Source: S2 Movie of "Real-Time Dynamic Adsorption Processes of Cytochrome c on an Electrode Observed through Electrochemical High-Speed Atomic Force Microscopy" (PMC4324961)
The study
The authors combine laboratory-built high-speed atomic force microscopy (AFM) with electrochemistry, to image an electrode surface in buffer while recording the redox current of a protein. The protein is purified horse heart cytochrome c; there are no cells. The main experiments use gold coated with a monolayer of 11-mercaptoundecanoic acid.

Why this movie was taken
It is the comparison experiment on bare gold without the monolayer. 1 µL of 1 mM cytochrome c was injected at 0 s and 2 µL more at 126 s (final 41 µM), in 10 mM phosphate buffer, pH 7.0. Synchronised voltammograms swept the potential between −0.4 and 0.2 V at 100 mV/s from 0 to 600 s; they are not shown here. Single panel: AFM topography without fluorescent labels; in the orange scale, brighter normally means higher. The printed clock runs from −7 s to 605 s, with playback at 10-fold speed. The caption gives a 150 × 150 nm field, but the printed axes extend to about 180 nm.

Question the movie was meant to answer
Does the topography of a bare gold electrode change after cytochrome c is added, and if so, how, when and where?

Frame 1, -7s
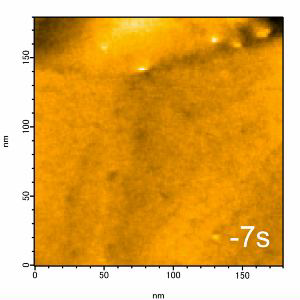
The system is a bare gold electrode in phosphate buffer, waiting for cytochrome c. This protein is a compact globule about 3 nm across that carries a single haem. In mitochondria the haem iron shuttles between Fe(III) and Fe(II), carrying electrons from complex III to complex IV, and a ring of lysines around the exposed haem edge steers docking onto acidic partners. A carboxyl-terminated monolayer imitates such a partner. Bare gold offers no such docking surface, and in other work cytochrome c often adsorbs strongly to bare metal, partly unfolds and exchanges electrons poorly. The experiment asks whether arriving protein builds up on the gold, and whether it stays mobile or sticks, while the potential sweeps repeatedly.

At −7 s neither protein nor sweep has begun, so all the relief belongs to the substrate. The gold forms a broad, smooth, gently undulating terrace, bounded by a groove that is probably a grain boundary, with a higher grain beyond it and deeper gaps at the far corners. The few raised specks, mostly along or beyond this boundary, must be gold asperities or contaminants; although some are several nanometres wide, they cannot be the injected cytochrome c. The nearly featureless terrace is the baseline against which adsorption can be judged.

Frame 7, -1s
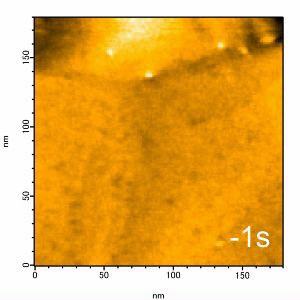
The bare gold remains unchanged up to the moment of injection. The terrace, the groove and the specks all shift together by about 6 nm in 6 s, which is drift of the sample under the tip rather than movement on the surface. The specks keep their places relative to the groove and to the shallow pits in the terrace, so they are fixed to the metal, as expected for gold asperities or firmly stuck contaminants. Small differences in how sharply they stand out come and go between scans and do not indicate growth.

No particles appear on the terrace, so the buffer alone deposits nothing visible on this timescale. Its faint, fluctuating mottling sets the noise against which adsorbed cytochrome c must be recognised. Because the drift is already about two protein diameters, any later claim that molecules bind or move has to be judged relative to the groove and the fixed specks.

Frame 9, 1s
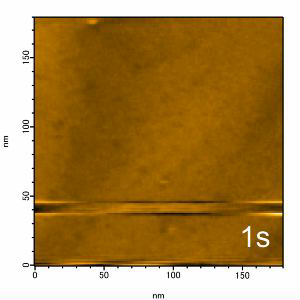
The injection jolts the electrode and probe, but the gold shows no adsorbed cytochrome c yet. The asperity on the groove and several shallow pits have moved together by roughly 55 nm, carrying most of the higher grain out of view. The metal was therefore displaced under the tip rather than remodelled. The streaked bands are brief losses of stable tip tracking, probably from added liquid, and the overall dimming probably reflects a changed height reference or scaling, not a sunken surface.

The terrace recognisable from before injection remains smooth and its pits unfilled. The small speck amid it was already present; another near the lower edge lies on newly exposed gold and cannot be counted as a binding event. At the fully mixed concentration, about 14 µM, diffusion could deliver roughly a monolayer in a second or so, so the protein has probably not yet mixed down to the surface. Molecules moving too fast to be imaged, or an even film, remain possible.

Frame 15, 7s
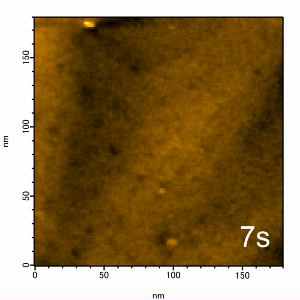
The gold still shows no cytochrome c that can be told apart from the metal, and it has settled mechanically after the injection. The shallow pits and both terrace specks are sharp again, with none filled or multiplied, so the faintness at 1 s came mostly from the height scale and unstable tracking, not from a film that formed and left. The specks shifted by about 6 nm within the first 2 s and hardly at all afterwards, which fits a disturbed electrode relaxing. The faint grain of the terrace varies from scan to scan, with no lasting particles.

One 6 s leg of the potential sweep has also passed without visible remodelling of the gold. The protein is probably still delayed by mixing, since a molecule this size needs tens of seconds to diffuse 0.1 mm. A uniform, conformal layer or molecules moving too fast for 2 s scans could also go unseen, so bare topography does not prove absence of binding.

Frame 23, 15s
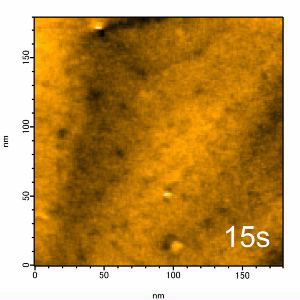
The gold still carries no recognisable cytochrome c, although the potential has now completed its first full 12 s cycle. The terrace brightens everywhere, including around the pits, within about 2 s. Because AFM heights are relative, this probably reflects a recovering height reference or scale and cannot be read as a protein film. The two terrace specks and the pits remain in the same arrangement, with no persistent new particles between them. The lower speck and the pit nearest the left-hand bright band look stronger, but both were already present, so contrast rather than growth is the likely cause. A faint oblique edge on the upper terrace is probably an atomic step in the gold that has become easier to see.

All these landmarks move together by about 5–6 nm, mostly in the last 2 s, so the electrode had not fully relaxed by 7 s as I suggested. Slow mixing still fits, as does a thin, even layer or protein too mobile to image.

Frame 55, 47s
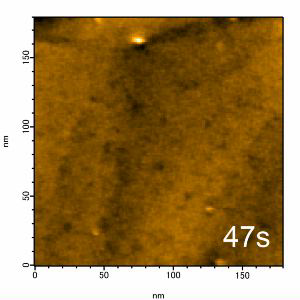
The gold still gains no recognisable cytochrome c particles, though more than two further potential cycles have passed. The groove asperity, the terrace specks and the main pits travel together by about 31 nm in 32 s. This steady 1 nm/s matches the rate before injection, so it is probably ordinary sample drift rather than the lingering relaxation I inferred at 15 s. Small pits and relief near the left edge and beyond the groove have drifted into view and are not new.

From about 37 s the terrace darkens as a whole while the asperity stands out more and the terrace specks weaken. Such opposing changes fit a shifted height scale better than selective protein binding to the asperity, although that is not excluded. The pits stay open and the fine mottling forms no lasting pattern. Slow delivery is becoming less convincing as time passes, but distant injection could still cause it; a thin conformal layer or highly mobile protein would also leave this topography.

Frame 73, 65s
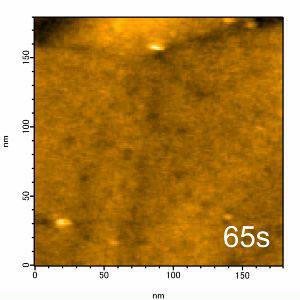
The gold has gained its first convincing new particle since injection. Its site, near the left edge on terrace already in view, is bare at 53 s and fully occupied at 55 s. It therefore landed as a ready-made object within one scan and did not grow in place. It then keeps its size through every scan to 65 s and drifts with the asperity and old specks to within about 2 nm, so the metal is holding it. At roughly 9 nm by 5 nm it is broader than one 3 nm cytochrome c, although the tip broadens small objects. It could be a protein cluster or partly unfolded, aggregated protein, which would fit slow delivery, but a single event could equally be loose debris.

Elsewhere, no population of particles has formed. More of the higher grain and its specks have simply drifted into view at about 0.8 nm/s. The terrace has recovered its brightness, supporting a height-scale cause for the earlier darkening. The pits look softer in the newest scan but were clear 4 s before, so film growth cannot yet be inferred.

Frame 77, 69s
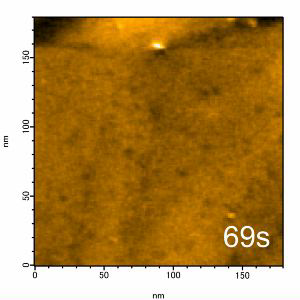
The new particle has come off the gold, so it was only weakly held. It was compact at 65 s. At 67 s it broke into two thin, offset streaks a few nanometres apart, while the groove asperity moved only about 1–2 nm. By 69 s its site was bare and the older terrace speck persisted. Such streaks mean that it shifted or rocked while the tip crossed it, or split; one scan cannot tell which.

It stayed for about 12–16 s, seen in seven successive scans. A loosely attached protein cluster that desorbed would fit, but so would debris swept away by the tip: in other work the tip of a high-speed AFM can pull off even tightly bound proteins (PMC7496922). The sweeping potential might also have loosened it, though a single event cannot link the loss to a phase of the sweep.

The particle left no visible residue, and the main pits are distinct again, so their softness at 65 s was not a growing film.

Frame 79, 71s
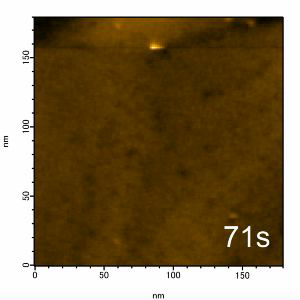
The gold gains no recognisable cytochrome c in these 2 s, and the loosely held particle does not return to its former site. The whole terrace darkens in one scan, as it did around 37 s. The main pits stay open, and the landmarks move by no more than about 1–2 nm, so this is more likely a change of height reference or scale than protein leaving the metal or a film dissolving.

The groove asperity now looks flatter, with a sharp edge and fine comb-like streaks. The tip probably tracked this steep feature poorly. A loose protein cluster or debris caught on the asperity or the tip could also disturb the trace, but one scan cannot show that. The smaller, left-hand pits fade along with the overall contrast, so they cannot be read as filling. A thin, even layer or protein moving too fast to image remains possible.

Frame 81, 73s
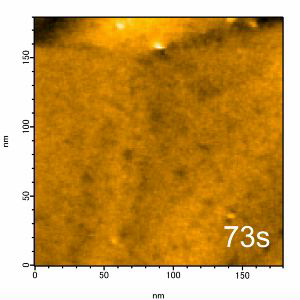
The gold shows no lasting change over these 2 s. The whole surface regains its height contrast in a single scan, with the terrace and higher grain brightening together while the main pits remain open. A protein layer filling in from solution would be unlikely to lift every region at once and leave the same relief, so this supports the view that the darkening at 71 s came from the height reference or scale and not from cytochrome c leaving.

The groove asperity is compact again and its comb-like streaks have gone, which fits a brief tracking fault. A loose molecule or cluster caught on the tip and then released is possible but not needed. The old specks and pits keep their arrangement to within about 2–3 nm, and no particle has returned to the vacated site near the left edge. Any cytochrome c present is therefore still too mobile, or too evenly spread, to recognise.

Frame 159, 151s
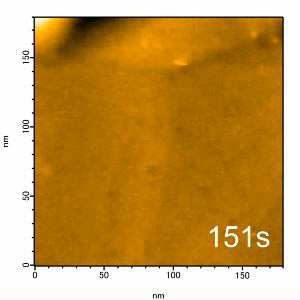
The gold keeps its relief through the second injection, and cytochrome c forms no lasting particles or recognisable film on it by 151 s, though its total concentration has tripled to a nominal 41 µM. Between 125 and 139 s the landmarks slip back by several nanometres, then drift on, so this dose disturbed the electrode far less than the first.

The terrace looks smoother and its pits shallower by 151 s, but this follows a much taller grain that drifts in beyond the groove from about 90 s and stretches the height scale. The groove itself loses contrast in step. Four of the larger terrace pits keep most of their depth relative to it, and the scan-to-scan mottling stays at the same fraction of groove depth as after the first dose. A spreading layer or a blunted tip should have changed the pits or mottling against that internal ruler.

The pit just below the groove, right of the asperity, is the exception: it loses most of its relative depth between about 100 and 140 s while its neighbours stay open. Protein lodging there would fit, but one pit near a step is weak evidence.

The right-hand terrace speck is barely visible and the lower one is lost, probably to the weaker contrast. The raised spot at the left edge drifted into view, so it is not evidence of new binding.

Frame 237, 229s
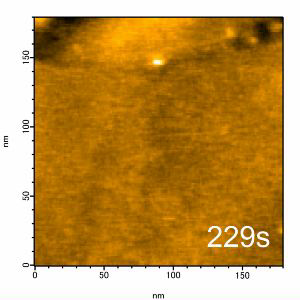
The bare gold changes state about 50 s after the second dose, probably because a restless layer of cytochrome c has reached it. Until about 161 s the scan-to-scan mottling is a constant 17% of the groove's depth, through both injections. It edges up afterwards, reaches 25% by 183 s and about 32% by 229 s. The tall grain does slip mostly out of view between 177 and 189 s and restores contrast, but that rescales groove and mottling alike and cannot raise their ratio.

The new texture forms short streaks along the scan lines and is almost uncorrelated from one 2 s scan to the next. Loosely bound protein that moves or is pushed by the tip would do this; so would noisier tracking by a tip carrying protein. Three terrace pits stay recognisable until about 211 s and are lost by 231 s, while the deepest one, left of the broad depression, keeps about half its relative depth. Protein filling pits would fit. The asperity, nearby specks and corner gaps remain distinct, arguing against severe blunting.

An isolated spot on the higher grain at 177 s appears in one scan. Another just below the groove stays from 185 to 189 s. They could be briefly bound protein or debris. No stable, countable molecules have accumulated.

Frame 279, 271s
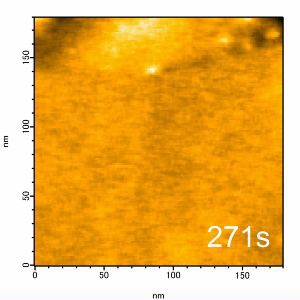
The gold remains under a fine, restless mottling that hides most of its small pits, which keeps a thin, mobile cytochrome c layer plausible without proving it. Relative to the groove, the mottling reaches its strongest level, nearly twice that before 161 s, by about 240 s and then levels off. The landmarks wander by no more than about 8 nm over roughly three and a half potential cycles, so drift has not carried the pits out of view. The broad, shallow depression running from the asperity into the terrace still shows, and the deepest pit beside it can still be made out in some scans at about half its former relative depth. Loose protein could mask the others. Tracking noise could too, and a protein-coated tip is possible, although the asperity is no broader than before the mottling began.

The grain texture differs from scan to scan and leaves no lasting particles, so any protein is not settling into an ordered or countable array. The sudden brightening between 265 and 271 s lifts terrace, higher grain and corner gap together, so it most likely reflects another height-reference shift and cannot be read as film growth. The asperity's weakening around 243–249 s reverses, so it was not lasting remodelling.

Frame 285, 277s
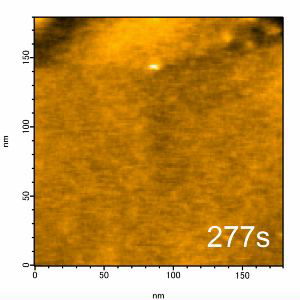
The gold surface shows no lasting change over these 6 s, which is half a potential cycle. Its restless mottling persists, so a thin, mobile layer of cytochrome c is still possible but no better supported. The brightening at 271 s largely reverses by 273 s, on the terrace, higher grain and corner gaps alike. This fits the passing height-reference or scale shift I inferred then, rather than protein leaving the metal all at once.

With the scale restored, the shallow depression running from the asperity into the terrace stands out again, while most of the small pits remain hidden. The asperity moves only about 3 nm and stays compact, so neither drift nor a badly blunted tip readily explains their loss. Loose protein over the pits or amplified tracking noise still could. The grains and short streaks rearrange from one 2 s scan to the next without leaving a stable particle, so any adsorbed molecules are not becoming individually resolvable.

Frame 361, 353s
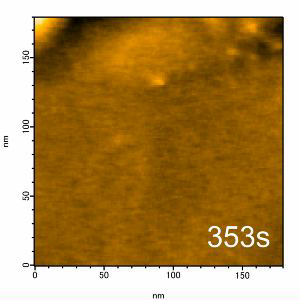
The gold now holds a raised patch that stays for tens of seconds, the longest-lived new object so far. Its site on the left-hand terrace is bare through 319 s, then carries a low patch about 6 nm across from 321 s in nearly every scan to 353 s. The patch moves with the groove asperity, so the metal is holding it. Its abrupt start on gold that was bare in every earlier scan favours a weakly held protein, or small cluster, over an old bump regaining contrast; debris remains possible. It lies within a few nanometres of a pit seen at 47 s, so a defect may have helped to hold it. Fainter spots elsewhere at 317–319 and 343 s are brief.

Around it the restless mottling persists for six more potential cycles without visible ordering or thickening, so a thin, mobile cytochrome c layer remains possible.

The landmarks drift by about 10 nm, bringing the tall corner grain back into view. Its return probably stretches the height scale, muting the terrace and asperity by 353 s; the terrace also brightens temporarily at 329 s, so its darkening is not steady loss of protein. The asperity alternates between compact and broad, flat-edged forms, which fits unstable tracking or a tip changed by loose protein.

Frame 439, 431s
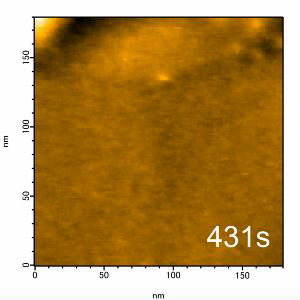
Compact particles, plausibly cytochrome c, now visit the bare gold more often than at any other time, yet none accumulates. From 361 to 365 s one spot per scan appears below the asperity, at successive places about 15–17 nm apart, and is gone at 367 s. That is what one particle hopping over the gold, or pushed by the tip, would look like, though three separate visitors cannot be excluded. Another stays near the lower edge from 377 to 385 s. A left-hand site is occupied for single scans at 395 and 417 s, and a faint spot higher on the left lasts from 403 to 407 s. At about 5–7 nm across, the clearer ones are close to what a tip-broadened single protein could give; small clusters, debris and, for single-scan spots, tracking spikes are also possible.

The left-hand patch seen at 353 s keeps its place relative to the asperity to 385 s and is gone at 387 s, after about 64 s in all. The lower-edge spot vanishes in the same 2 s, so one disturbance, perhaps by the tip, may have removed both. The potential sweeps throughout, yet these few events cannot be tied to its phase.

The asperity wanders about 10 nm and largely returns. The fine mottling persists, so a thin, mobile layer remains possible but shows no thickening or order.

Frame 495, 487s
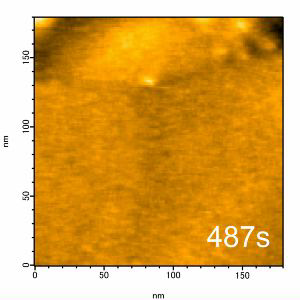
The gold still shows no build-up of cytochrome c through nearly five more potential cycles, and any adsorbed layer remains thin, restless and unordered. The landmarks barely move until about 469 s, then drift roughly 8 nm by 487 s, carrying most of the tall corner grain out of view. The terrace and higher grain brighten together between 477 and 487 s, so a released height scale explains this better than a sudden protein film. The shallow depression below the asperity still shows, so the metal's broad relief is intact.

The mottling looks smoother at 459 s, but relative to the groove it eases only slightly, and dips again around 473–477 s before recovering. It stays well above its level before the second dose took effect, so the change at 459 s is not loss of a layer. The deepest pit beside the depression is recognisable in fewer than half of the scans and most others stay hidden, which a partial covering of protein or tracking noise could cause. Faint spots near the groove at 441 s and the lower edge at 477 s do not persist, so brief protein visits and noise remain indistinguishable.

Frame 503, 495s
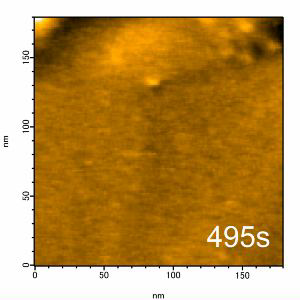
The gold shows no lasting gain or loss of cytochrome c over these 8 s, although the potential reverses at least once. The terrace and higher grain darken together from 491 s as the tall corner grain edges back into view and the landmarks drift about 3–4 nm. This pairing repeats the one seen up to 353 s, in the opposite direction to the brightening at 487 s, so the height scale is probably stretching again; protein leaving the metal would not need to follow the grain's position.

The asperity turns from a compact peak into a dimmer, flat-edged form by 493 s, which fits imperfect tip tracking or a tip altered by loose protein. The broad depression below it persists while most of the small pits stay hidden. The mottling rearranges in every 2 s scan, and the short streaks on the terrace at 495 s appear in that scan only. A thin, mobile protein layer therefore remains possible, still with no sign of ordering or build-up.

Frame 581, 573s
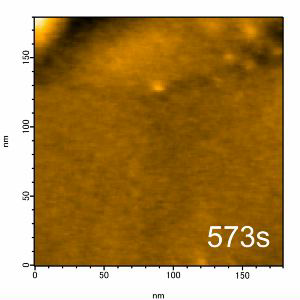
The gold gains a second well-held particle near the end of this interval, while the rest of its surface shows no build-up of cytochrome c through about six and a half more potential cycles. At the lower edge, on gold that was in view and bare through 567 s, a raised spot appears at 569 s and keeps its place relative to the asperity at 571 and 573 s. Debris is possible, but an attached protein cluster fits better than a fixed gold bump, which should have shown earlier. Other visitors are brief: one just below the groove on the left at 517–519 s, one near the lower edge at 533 s that is gone by 547 s, and a streak near that edge at 543 s.

The landmarks drift only about 6 nm, bringing more of the tall corner grain into view. From about 525 s the terrace stays darker and its mottling looks fainter as that grain fills the corner, so a stretched height scale explains the change better than protein leaving.

The asperity changes from flat-edged to compact by 573 s, and small specks beyond the groove remain separate. The pit just below the groove, right of the asperity, has also regained much of its depth relative to the groove, while others stay hidden. A tip that resolves one small pit should not erase the rest, so local filling by protein gains support, though noise still competes.

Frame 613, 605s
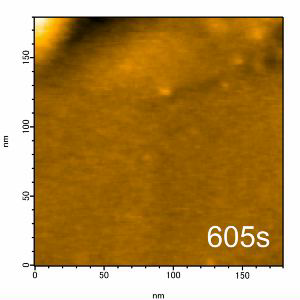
The bare gold ends the experiment without visible build-up or ordering of cytochrome c. Any adsorbed protein is a thin, unresolved layer with a few held particles. The asperity and specks beyond the groove drift together by about 6 nm.

The lower-edge spot that arrived at 569 s is present in scan after scan to 605 s and keeps its place relative to the asperity within a few nanometres. It has therefore stayed for at least 36 s, which fits a firmly held protein cluster better than a gold bump, since its site was bare just before. In contrast, a compact spot on the left lasts only from 585 to 587 s, and a streaky one higher on the left at 601 s is absent at 599 and 605 s. A faint new bump on the central terrace at 605 s cannot be tested further. The pit just below the groove, right of the asperity, shows in most of these scans, whereas the other old pits are faint or hidden.

The sweep stops at 600 s with no abrupt change. The mottling looks fine and muted, but in the last scans it is still about one and a half times its level before 161 s relative to the groove. The sweep is therefore not needed from moment to moment to sustain it. Overall, the movie shows no lasting build-up of resolvable protein; weak, mobile adsorption and an even, conformal film both remain possible.

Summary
Cytochrome c is a 3 nm haem protein that passes electrons after docking through its lysine-rich face. Bare gold offers no acidic docking surface, and in other work the protein easily denatures on bare electrodes (PMC3472837). Before injection (−7 to −1 s) the gold was a smooth terrace with small pits, bounded by a groove bearing an asperity. The first dose jolted the electrode at 1 s, but no recognisable protein followed immediately. One particle landed whole at 55 s and was gone by 69 s. From about 90 s a tall grain drifting into view flattened the displayed relief, but measured against the groove's depth most pits and the mottling were unchanged to about 161 s. From about 177–183 s, some 50 s after the second dose at 126 s, the surface became restless. Scan-to-scan mottling nearly doubled relative to the groove by 240 s, and three pits were lost between about 205 and 231 s. Compact particles then visited the gold for seconds to about a minute. The asperity, groove and broad depression endured to 605 s. The gold thus kept its large relief, gained no ordered or countable array, and probably carried a thin, mobile protein layer.

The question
Yes, the topography changed, but modestly. Cytochrome c produced no lasting build-up of resolvable particles and no large-scale remodelling: the same asperity and groove persist from −7 to 605 s. The terrace-wide change is the restless, streaked mottling and the loss of most pits, beginning about 50 s after the second dose. The tall grain's height stretching cannot explain it, because groove and mottling would rescale together. In the study's monolayer movie, similar scan-line streaking grew alongside the redox wave, so arriving protein can produce it; a tip carrying protein or noisier tracking could too. The local changes are a particle on the left-hand terrace (55–67 s), a left-hand patch (321–385 s), a spot near the lower edge (377–385 s), a lower-edge particle (569 s to the end) and briefer spots. Apart from the 55–67 s particle, spot detections rose from 3 in 63 scans between 37 and 175 s to 59 in 215 scans afterwards, counting a spot again in each scan. An even film would go unseen. Nothing can be tied to the sweep's phase or to electron transfer.

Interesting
1. The pits had separate fates. Three closed between about 205 and 231 s, the deepest kept about half its relative depth, and one below the groove faded at about 100–140 s and was clear again by 501–605 s. A blunted tip should affect all alike, so protein may fill pits individually (low to moderate confidence). Fixed-scale height profiles, a buffer-only sweep, and scraping a small square clear with the tip would test this.

2. Particles may hop. One spot per scan at 361, 363 and 365 s moved about 15–17 nm each time, then vanished. A mobile, weakly held protein fits, but so do tip pushing and separate visitors (low confidence). Faster scans of a smaller field, at several tip forces and fixed potentials, with protein-free controls, would separate them.

3. A few sites hold particles longer. The 321–385 s patch lies within a few nanometres of a pit seen at 47 s, so defects might trap protein; it disappeared in the same 2 s as the spot at 377–385 s, suggesting a shared cause such as the tip. The lower-edge particle stayed at least 36 s on gold that had been bare through 567 s, so it is more likely attached protein than a gold bump. Confidence is low with so few cases. Mapping many landing sites against gold defects imaged beforehand would test it.

